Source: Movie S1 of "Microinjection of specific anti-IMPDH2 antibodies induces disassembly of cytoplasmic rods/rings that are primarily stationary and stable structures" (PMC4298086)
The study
The authors treat cultured mammalian cells with drugs that interfere with GTP or CTP synthesis, which makes cytoplasmic structures called "rods and rings" form. These contain the enzyme IMPDH2. The authors follow them in live cells, using either microinjected fluorescent antibody or GFP-tagged IMPDH2.

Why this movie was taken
It belongs to the antibody microinjection experiments. COS-7 cells (green monkey kidney) were treated with 1 mM ribavirin for 24 h, then injected with rabbit anti-IMPDH2 antibody coupled to Alexa 488 (green, labels IMPDH2 in rods and rings). The nucleus is stained with the DNA dye Draq5 (red). Single panel, live confocal imaging at 37°C. Recording began 10–15 min after injection and lasted 10 min, with pictures stated to be 10 s apart; playback is 100 times accelerated. The file has about 200 frames, more than that interval gives, so the real time per frame is unsure. Scale bar 10 µm.

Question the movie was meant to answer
How do the antibody-labelled rods and rings behave over time in a live cell, in position, size and shape?

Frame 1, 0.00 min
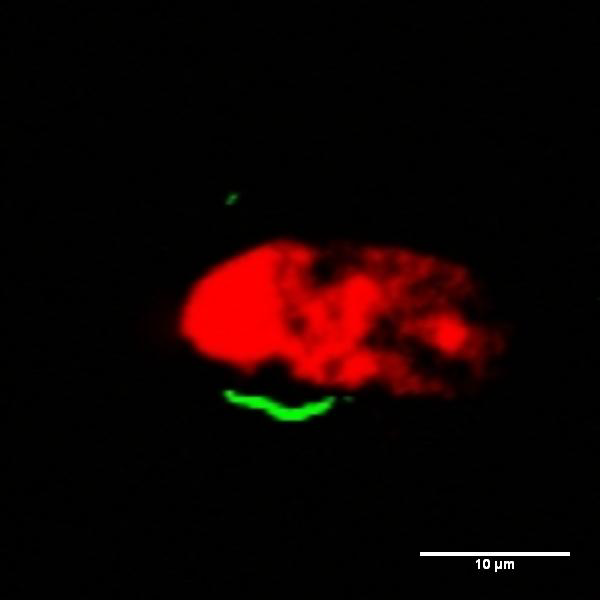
This COS-7 cell has packed much of its IMPDH2 into a cytoplasmic rod, its expected response after a day in ribavirin. IMPDH2 converts IMP to XMP, the rate-limiting step of guanine nucleotide synthesis. Ribavirin, once phosphorylated in the cell, blocks this enzyme and GTP falls. Other work shows that IMPDH2 octamers then stack into filaments, which bundle into rods and rings. Assembled enzyme resists feedback inhibition by GTP when IMP is plentiful (PMC7018514), so the rod probably holds IMPDH2 in a form ready to make GTP.

The injected anti-IMPDH2 antibody marks one main rod, about 8 µm long, lying just outside the nucleus and running roughly along its long side. The rod is gently bent, so the bundle is either flexible or held in a curve by its surroundings. A faint speck beyond one end may be a separate piece or part of the rod leaving the focal plane. A second piece, just under 1 µm, lies in the cytoplasm on the opposite side of the nucleus; no closed ring is visible. Draq5 fills the nucleus very unevenly, which could reflect tilt, dye uptake or injection damage.

The movie asks whether such assemblies drift, bend, grow, break or join. One caution is that the antibody may act on what it labels: in companion recordings with the same antibody, rods in other cells shrink or break into fragments.

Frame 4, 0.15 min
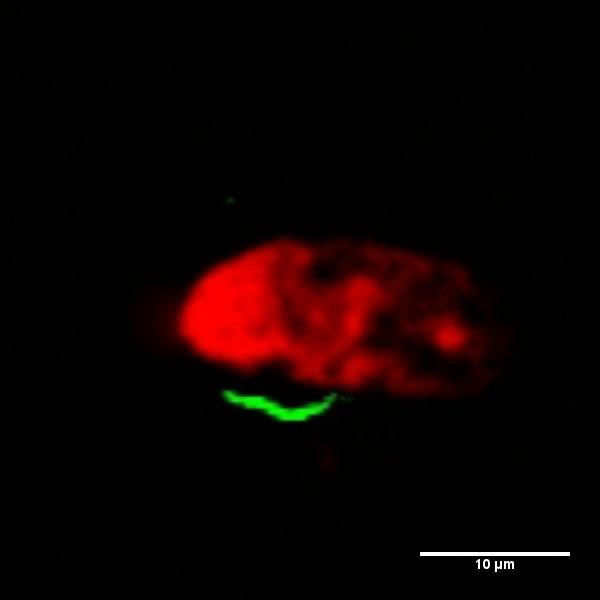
The rod holds its place beside the nucleus and keeps the same bend and nearly the same length, so the IMPDH2 bundle is not measurably growing, breaking or travelling over these few seconds. A bundle several micrometres long should diffuse very slowly in crowded cytoplasm, so this stillness needs no special anchor, though a tether cannot be excluded. The lasting curve shows that the bundle is not springing straight; either it was built bent or its surroundings hold it.

The short piece across the nucleus fades almost to a dot, and the rod's tip nearest the faint speck thins slightly. This could be IMPDH2 disassembling, but tilt or drift out of the focal plane is more likely, because the Draq5 signal also dims and its chromatin pattern shifts subtly inside an almost unchanged nuclear outline. Bleaching may add to the Draq5 loss. If the short piece brightens again, disassembly becomes less likely.

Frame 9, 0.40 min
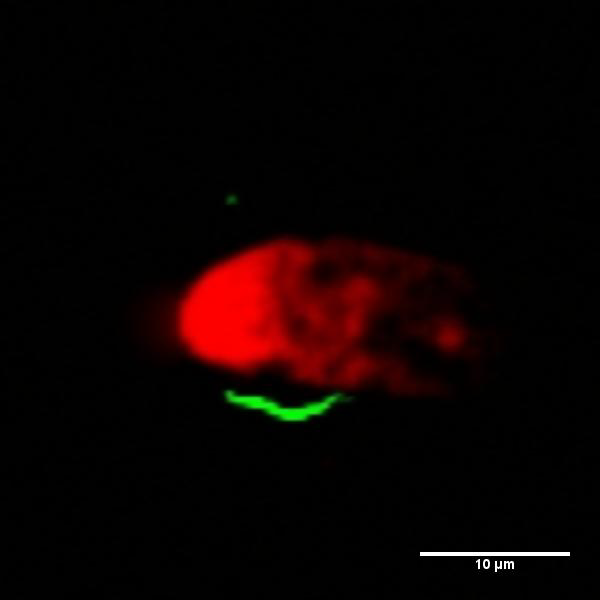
The short IMPDH2 piece on the far side of the nucleus brightens again in the same place, recovering steadily from almost nothing, which makes the disassembly considered earlier less likely. It was probably moving in and out of the focal plane. At the same time the main rod's thin end becomes linked to the faint speck by a weakly labelled bridge. The simplest reading is that the speck is the rod's own tapering tip coming into focus, though a fragment joining or filaments being added at the end would look similar in one optical section.

The nucleus supports a slow tilt or focus shift: Draq5 fades progressively at the weakly stained end, while the bright pole becomes stronger and more uniform. Bleaching alone should not brighten one end, although dye redistribution remains possible. Through all this the rod keeps its bend and its place beside the nucleus, shifting by only a fraction of a micrometre, so the bundle itself looks stable.

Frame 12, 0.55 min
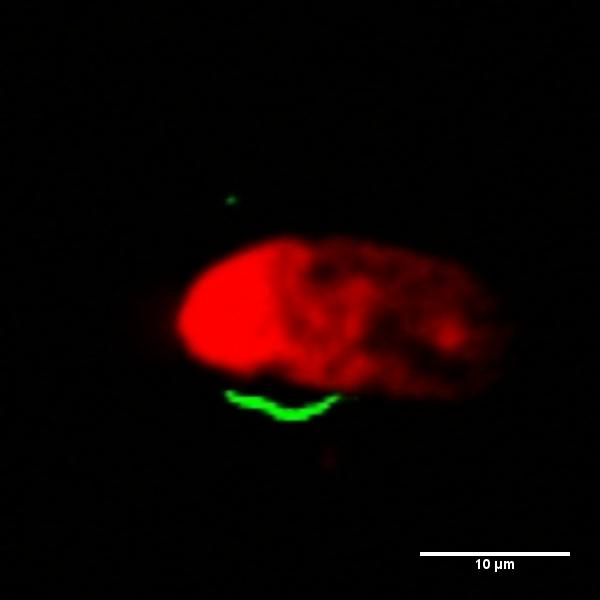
The IMPDH2 bundle stays assembled and in place beside the nucleus, with its bend and thickness unchanged. Only its faint tip changes: the weak link beyond the thin end fades again, leaving a bare trace. Appearing and fading within seconds is easier to explain as a tapering end crossing the edge of the focal plane than as lasting filament growth or a fragment fusing on. The short piece across the nucleus stays small and dim, in the same spot.

The nucleus supports a focus change. Draq5 signal returns at the weakly stained end, where the rounded nuclear edge reappears, while the dark, probably nucleolar, regions keep their positions. This recovery argues against bleaching as the main cause of the earlier fading. The bright pole also strengthens, so the see-saw tilt I suggested fits less well than overall focal drift, though more dye binding is possible. A faint Draq5 speck in the cytoplasm beyond the rod becomes more visible; its identity is unclear.

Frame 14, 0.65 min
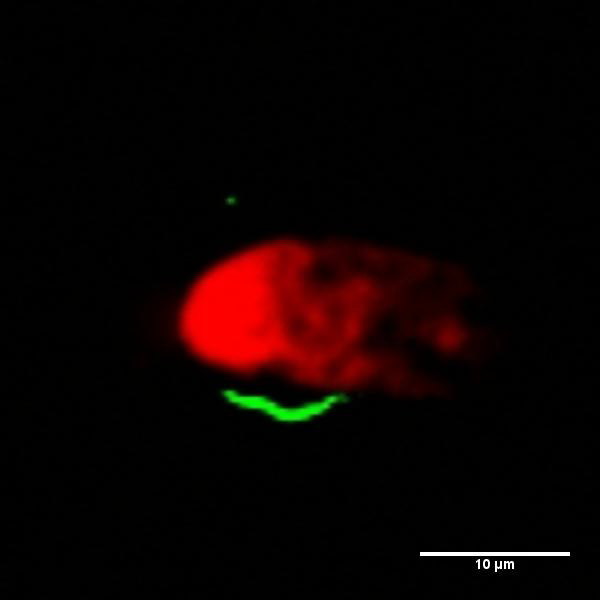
The IMPDH2 rod persists as one bent, stable bundle, with no visible sign of breaking, closing into a ring or moving along the nucleus. Its thin tip regains label over a few tenths of a micrometre and the opposite end reaches out very slightly. Both changes are too small to show that IMPDH2 is being added. The short piece on the other side of the nucleus also keeps its place and size.

The weakly stained end of the nucleus steadily loses Draq5 again, the bright pole draws in slightly, and the cytoplasmic Draq5 speck disappears. Since 0.40 min the rod's tip has gained label when this nuclear end dimmed and lost it when the end recovered. That opposite behaviour suggests they lie at different heights, so a small focal shift, or a small vertical movement of the cell, brings one in as the other leaves. Bleaching may add to the Draq5 loss but would not brighten the tip.

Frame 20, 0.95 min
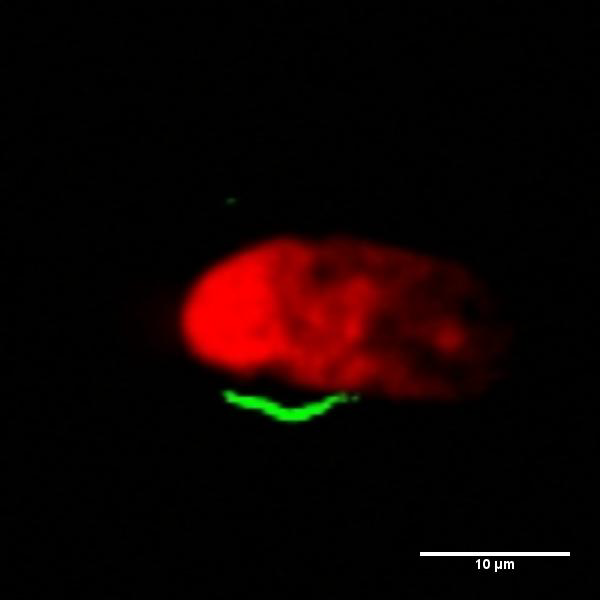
The main IMPDH2 rod stays intact, keeping its bend, thickness and place along the nucleus, so the bundle is not visibly remodelling. Faint label again extends beyond its thin end, and by 0.95 min this has resolved into a separate speck less than 1 µm away. Because label has come and gone here before, this is probably the tapering tip wavering at the edge of focus, not a fragment breaking off.

The short piece on the far side of the nucleus stays near its earlier brightness until about 0.85 min, then loses more than half of it within a few seconds, without moving sideways. So abrupt a drop, after an earlier recovery, makes vertical movement likelier than disassembly, though loss of IMPDH2 is not excluded.

Draq5 signal returns at the weakly stained nuclear end, mostly late in the interval, and the rounded edge reappears. The tip and this end now gain signal together, so the opposite behaviour I described at 0.65 min does not hold. One uniform focal shift is therefore too simple; the nucleus and the IMPDH2 pieces may tilt or shift in height partly independently.

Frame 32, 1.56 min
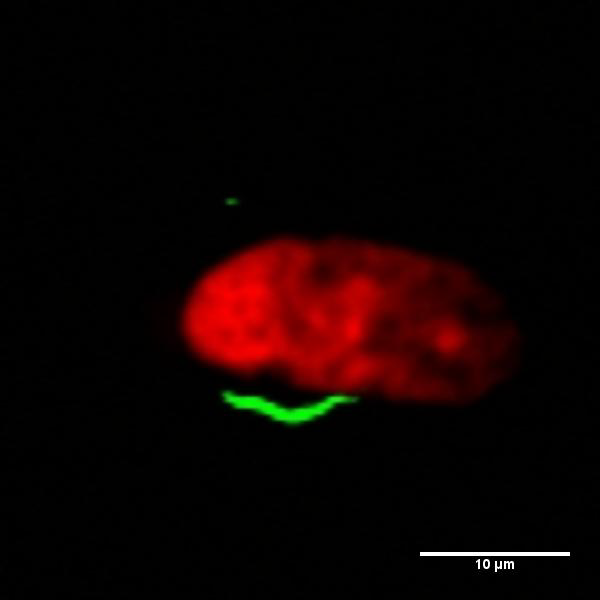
The IMPDH2 rod remains one bundle, with its bend and place beside the nucleus unchanged. The separate speck becomes continuous with the thin end, first through a faint bridge at 1.06 min and then as a more complete taper. Because the tip now ends where the speck already lay, the rod has probably not grown; its own thin end is more fully in focus, and including it the rod spans about 9 µm. Capture of a fragment is not excluded. The whole rod also carries nearly a tenth more label and looks very slightly broader, which fits better focus, though more injected antibody may still be binding.

The short piece across the nucleus recovers by 1.06 min and stays visible in the same spot. This second recovery further weakens disassembly as the cause of its fading.

The bright nuclear pole dims abruptly by 1.16 min, exposing fine Draq5 texture that was probably hidden by saturation, while the weak end gains signal only later and its rounded edge fills out. The different timing suggests that tilt or dye redistribution adds to any shared focal shift.

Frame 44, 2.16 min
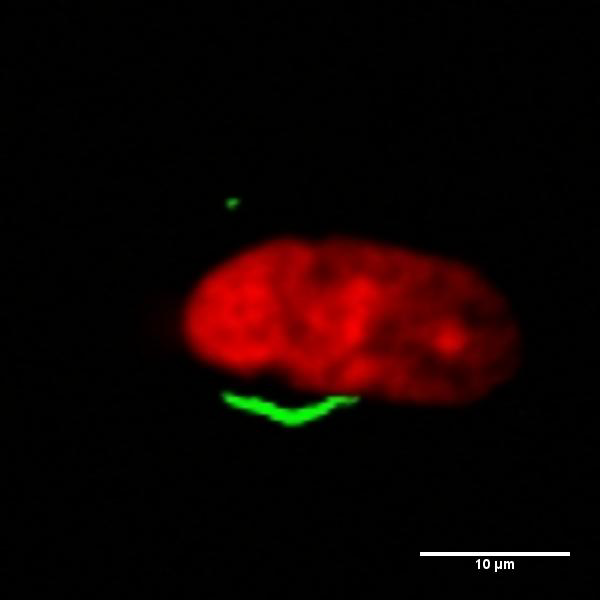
The IMPDH2 rod stays a single bundle, with no breakage or closing into a ring, but it now shows its fullest outline. Its label has climbed by about a third since 0.40 min, and the region around the bend has broadened by roughly 0.15 µm, much of this before 1.56 min. Bleaching or disassembly cannot produce such a gain. Because the weak nuclear end brightens too, rod and nucleus are probably both settling into focus, although continued antibody binding or addition of IMPDH2 would look similar. The rod still spans about 9 µm and keeps its central bend. The tapered end fades a little around 1.76 min, then becomes stronger without reaching further. The arm away from the taper looks slightly straighter, but this is below the resolution limit.

The short IMPDH2 piece reaches its brightest in the recording so far, clearly above its starting level, in the same spot, which again does not look like disassembly.

Draq5 evens out gradually: the bright pole dims a little while the weak end fills in. The chromatin pattern hardly changes, so any focal shift is slight; a little tilt or dye redistribution may add to it, and bleaching may contribute to the dimming pole.

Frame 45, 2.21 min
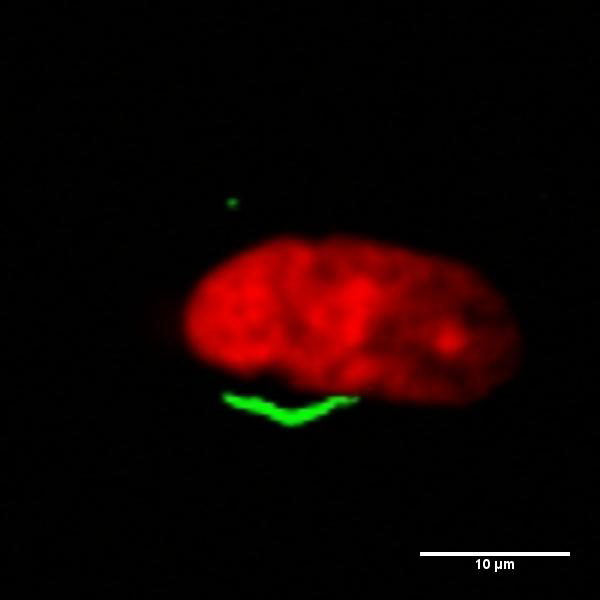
The IMPDH2 rod does not visibly change over these few seconds. It keeps its 9 µm span, its central bend and its place along the nucleus, and the tapered end stays continuous and reaches the same point. The arm away from the taper keeps the line it had at 2.16 min, so nothing here shows flexing.

The short IMPDH2 piece becomes a little dimmer and smaller without moving sideways. It has faded and recovered twice before, so a small height change remains likelier than loss of enzyme, and one such step is too small to count as an event.

The nucleus is what changes: Draq5 rises by more than a tenth across its middle, and by 20–30% near the edge farthest from the rod, while the bright pole stays level and the weak end gains only slightly. The chromatin pattern and outline hold. Bleaching cannot brighten anything, and an optical section sliding through a tilted nucleus would explain a local gain better than chromatin rearrangement; uneven dye uptake is also possible.

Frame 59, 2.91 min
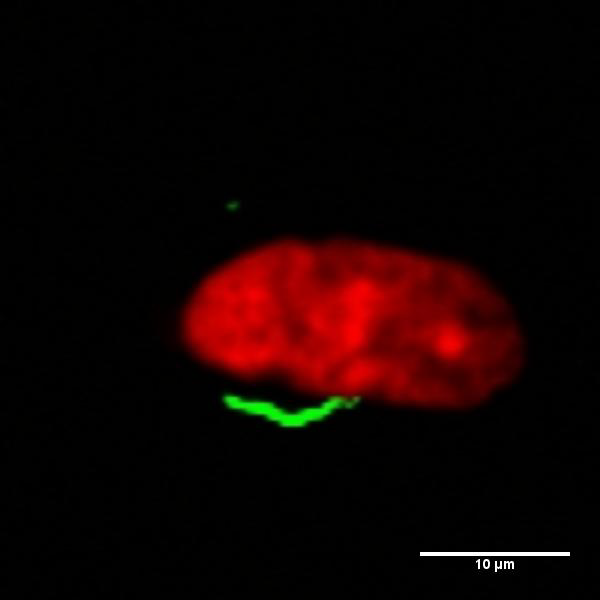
The IMPDH2 rod stays assembled, keeping its central bend, thickness and place beside the nucleus, but its tapered end loses label. From about 2.46 min the last micrometre becomes faint, and by 2.91 min it is patchy and slightly uneven, while still reaching about the same point. Because the reach holds, this is probably the thin end slipping toward the edge of focus again and not a shrinking rod. The taper presumably holds few filaments, so loosening or splaying there is possible but cannot be resolved.

The short IMPDH2 piece rebounds by 2.41 min, then fades for the third time. It shifts by about 0.2 µm in the same direction as the nucleus and rod, so the whole cell or the stage probably moved slightly, not the piece alone.

The nucleus first brightens further: by 2.36 min the Draq5 gain that began in its middle has spread to the bright pole and the edge facing the rod, briefly saturating parts of them. The bright pole and middle then dim while the weak end keeps gaining, so staining evens out again. The travelling gain points to a change in height or tilt; bleaching may contribute only to the later losses.

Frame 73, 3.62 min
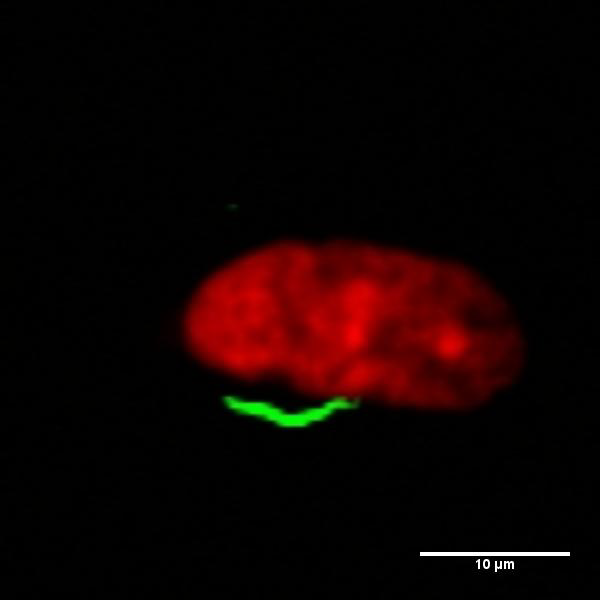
The main IMPDH2 rod still does not remodel: it keeps its bend, its span of about 9 µm and its place beside the nucleus. The weak last micrometre stays faint and varies slightly, but its reach holds, so IMPDH2 there is neither visibly extending nor retracting. The free end opposite the taper looks marginally thinner by 3.62 min, too small a change to call loss of enzyme.

The short IMPDH2 piece fades in the same spot, with slight rebounds at 3.27 and 3.52 min, and is barely detectable by 3.62 min. Those rebounds, and its two earlier recoveries, still favour height changes over steady disassembly, although Alexa 488 bleaching or real loss could contribute.

Draq5 now dims gradually across most of the nucleus, including the bright pole, while the chromatin pattern stays recognisable and in place. Unlike the earlier opposing changes at the two ends, this shared decline fits bleaching well, with little need for further tilt.

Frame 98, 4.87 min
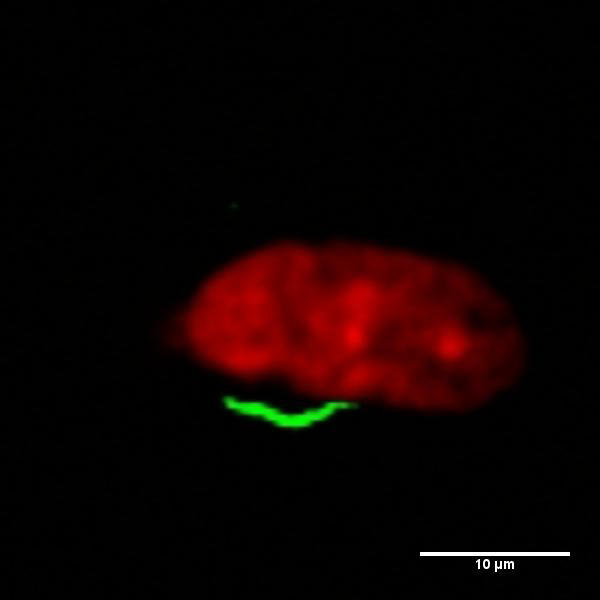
The IMPDH2 rod stays one bundle over more than a minute, keeping its bend, its span of about 9 µm and its position against the nucleus, but it becomes a little slimmer: the region around the bend narrows by just under a tenth and the rod loses a similar share of its label. Defocus, Alexa 488 bleaching or some loss of filaments could each do this. The weak tip becomes a smoother, continuous taper by 4.02 min, flickers at 4.67 min and returns, ending at about the same point, though less of it is strongly labelled. The frayed look at 3.62 min was therefore probably not lasting splaying of filaments.

The short IMPDH2 piece stays in place and flickers, rebounding around 3.92, 4.32 and 4.52 min to about half of its starting brightness before fading again. Such quick returns still favour height changes, but each peak is now well below those before 2.5 min, so gradual loss of enzyme or label remains open.

The nucleus changes at its brighter pole. A faint Draq5 extension, 1–2 µm long, becomes clear by 4.02 min and persists. This could be a sloping part of the nucleus entering focus, a small nuclear bleb or dye in nearby cytoplasm. Elsewhere Draq5 keeps dimming with its chromatin pattern in place, which further supports bleaching.

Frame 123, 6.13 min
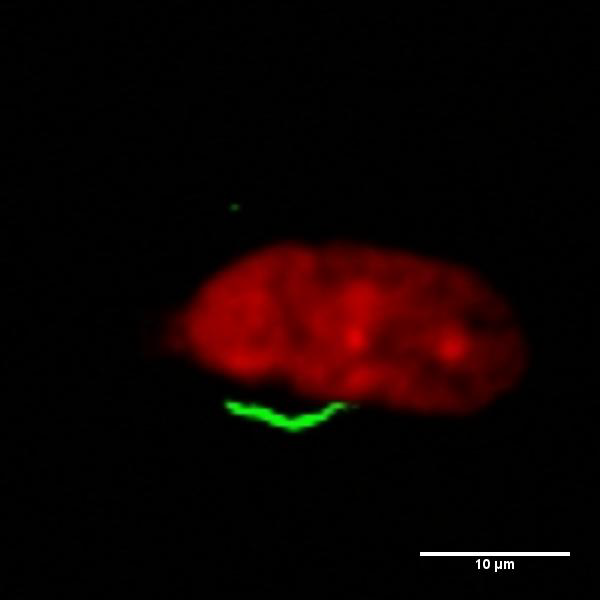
The IMPDH2 bundle persists beside the nucleus as one bent rod, but its labelled outline continues to slim slightly and the thin end fades. From 5.53 min the last micrometre is only a trace, nearly absent at 5.93 min and faintly back at 6.13 min in about the same place, so lasting retraction is not shown. The slimming is gradual, clearest in the arm leading from the free end to the bend, and the bend looks a little sharper. A small focal shift or Alexa 488 bleaching could narrow the visible edge of so bright a rod; real loss of filaments is also possible, since rods in companion recordings lose label after the same antibody injection.

The short IMPDH2 piece flickers, then partly recovers by 6.13 min while the rod's tip is weak. That again weakens steady disassembly, and bleaching alone cannot explain it.

Rod and nucleus shift together by 0.1–0.2 µm, suggesting cell or stage drift, not transport. Draq5 dims until about 5.7 min, then begins to recover with its chromatin pattern kept, so bleaching is no longer the only influence. The faint extension at the brighter pole persists and reaches marginally further; its identity remains uncertain.

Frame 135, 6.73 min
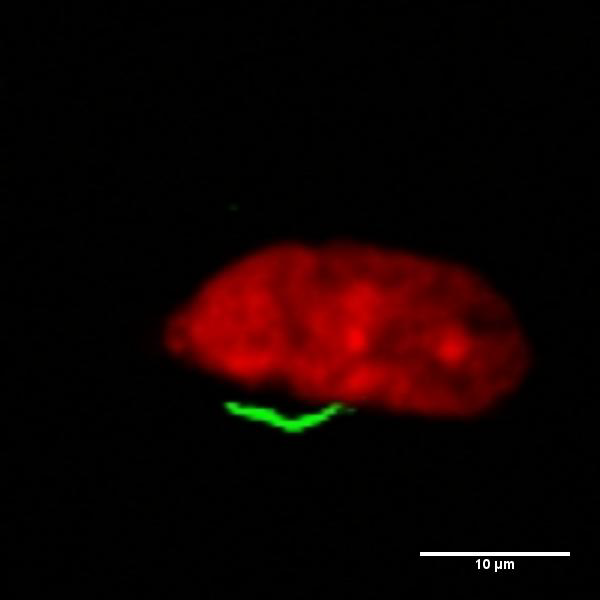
The nucleus now shows that the faint Draq5 extension at its brighter pole is probably part of the nucleus itself. Until 6.43 min it is a diffuse smear; by 6.53 min it has become a compact knob about 1.5 µm across, with a dim centre and brighter rim, joined to the main body. This looks like a small lobe or bleb coming into focus, which makes dye in nearby cytoplasm less likely, although a bleb changing shape could look similar.

Draq5 also strengthens moderately across the nucleus, and the weak end's edge fills out. Bleaching cannot do this, so the steady dimming I credited mostly to bleaching must have included some focus or height change.

The main IMPDH2 rod keeps its bend and place, slightly slimmer, with a faint, patchy tip that reaches the same point. The short piece flickers and fades almost to nothing without moving sideways. Its loss as the nucleus sharpens fits the two lying at different heights, though bleaching or loss of enzyme may contribute.

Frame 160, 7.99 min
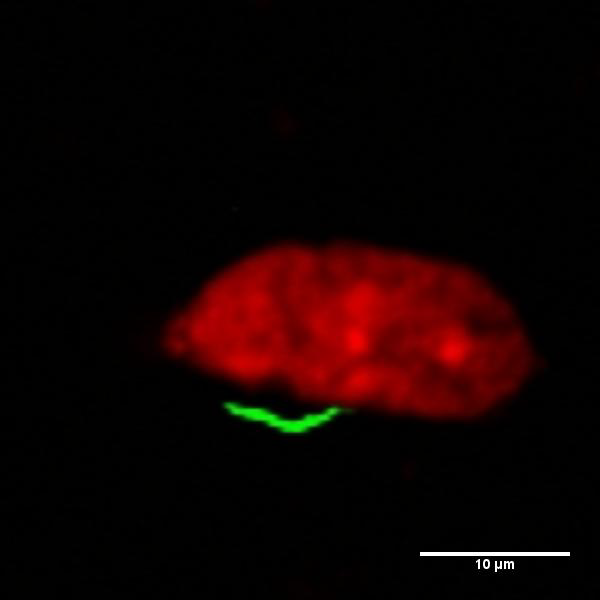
The main IMPDH2 rod stays one bent bundle beside the nucleus for more than another minute, with no visible growth, breakage or closing into a ring. The free end opposite the taper looks slightly slimmer by 7.99 min, continuing a slow loss of label and width that began after about 2.2 min; bleaching or focus could explain it as well as loss of filaments. The weak tip nearly vanishes at 6.93 min, then flickers between a faint taper and a separate speck without reaching further, so there is no sign of enzyme being added there.

The short IMPDH2 piece is lost from view by about 7.14 min, leaving at most a trace in the same spot at 7.99 min. Earlier recoveries favour a height change, but gradual loss remains open.

The nucleus keeps gaining Draq5 until about 7.1 min, again the opposite of bleaching. The knob keeps its dim centre and brighter rim, which supports a lasting lobe or bleb rather than a brief change in shape. From 6.93 min a faint point of Draq5 also projects from the opposite pole and slowly strengthens, perhaps a sloping nuclear edge entering focus or a bleb forming. Chromatin otherwise holds its pattern.

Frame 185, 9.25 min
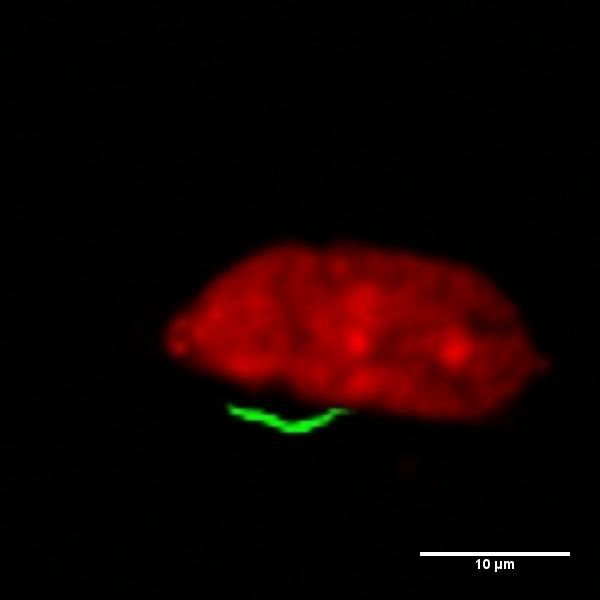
The main IMPDH2 rod still does not move along the nucleus, break or close into a ring, and it keeps its central bend. Its free end opposite the taper thins and fades progressively, losing about a fifth of its label while the middle of the rod loses about half that share. Alexa 488 bleaching should dim both alike, so local defocus or loss of filaments from this end fits better. The strongly labelled edge there draws back by roughly 0.2 µm more than the nucleus shifts, but a fading end would seem to shorten in the same way. Companion recordings show rods shrinking toward dots and fragments after the same antibody injection, so slow erosion is a real possibility. The tapered tip flickers without reaching further, and the short piece shows no recovery, so its loss remains unexplained.

The nucleus sharpens at both poles. The knob's rim becomes clearer around its dim centre, while the faint point at the opposite pole brightens steadily into a distinct small bump reaching slightly further out. A small Draq5 spot also emerges near the nuclear edge farthest from the rod. Since these features appear gradually while the main chromatin pattern holds, a slight height change is likelier than chromatin rearrangement, though the bump could be a growing bleb.

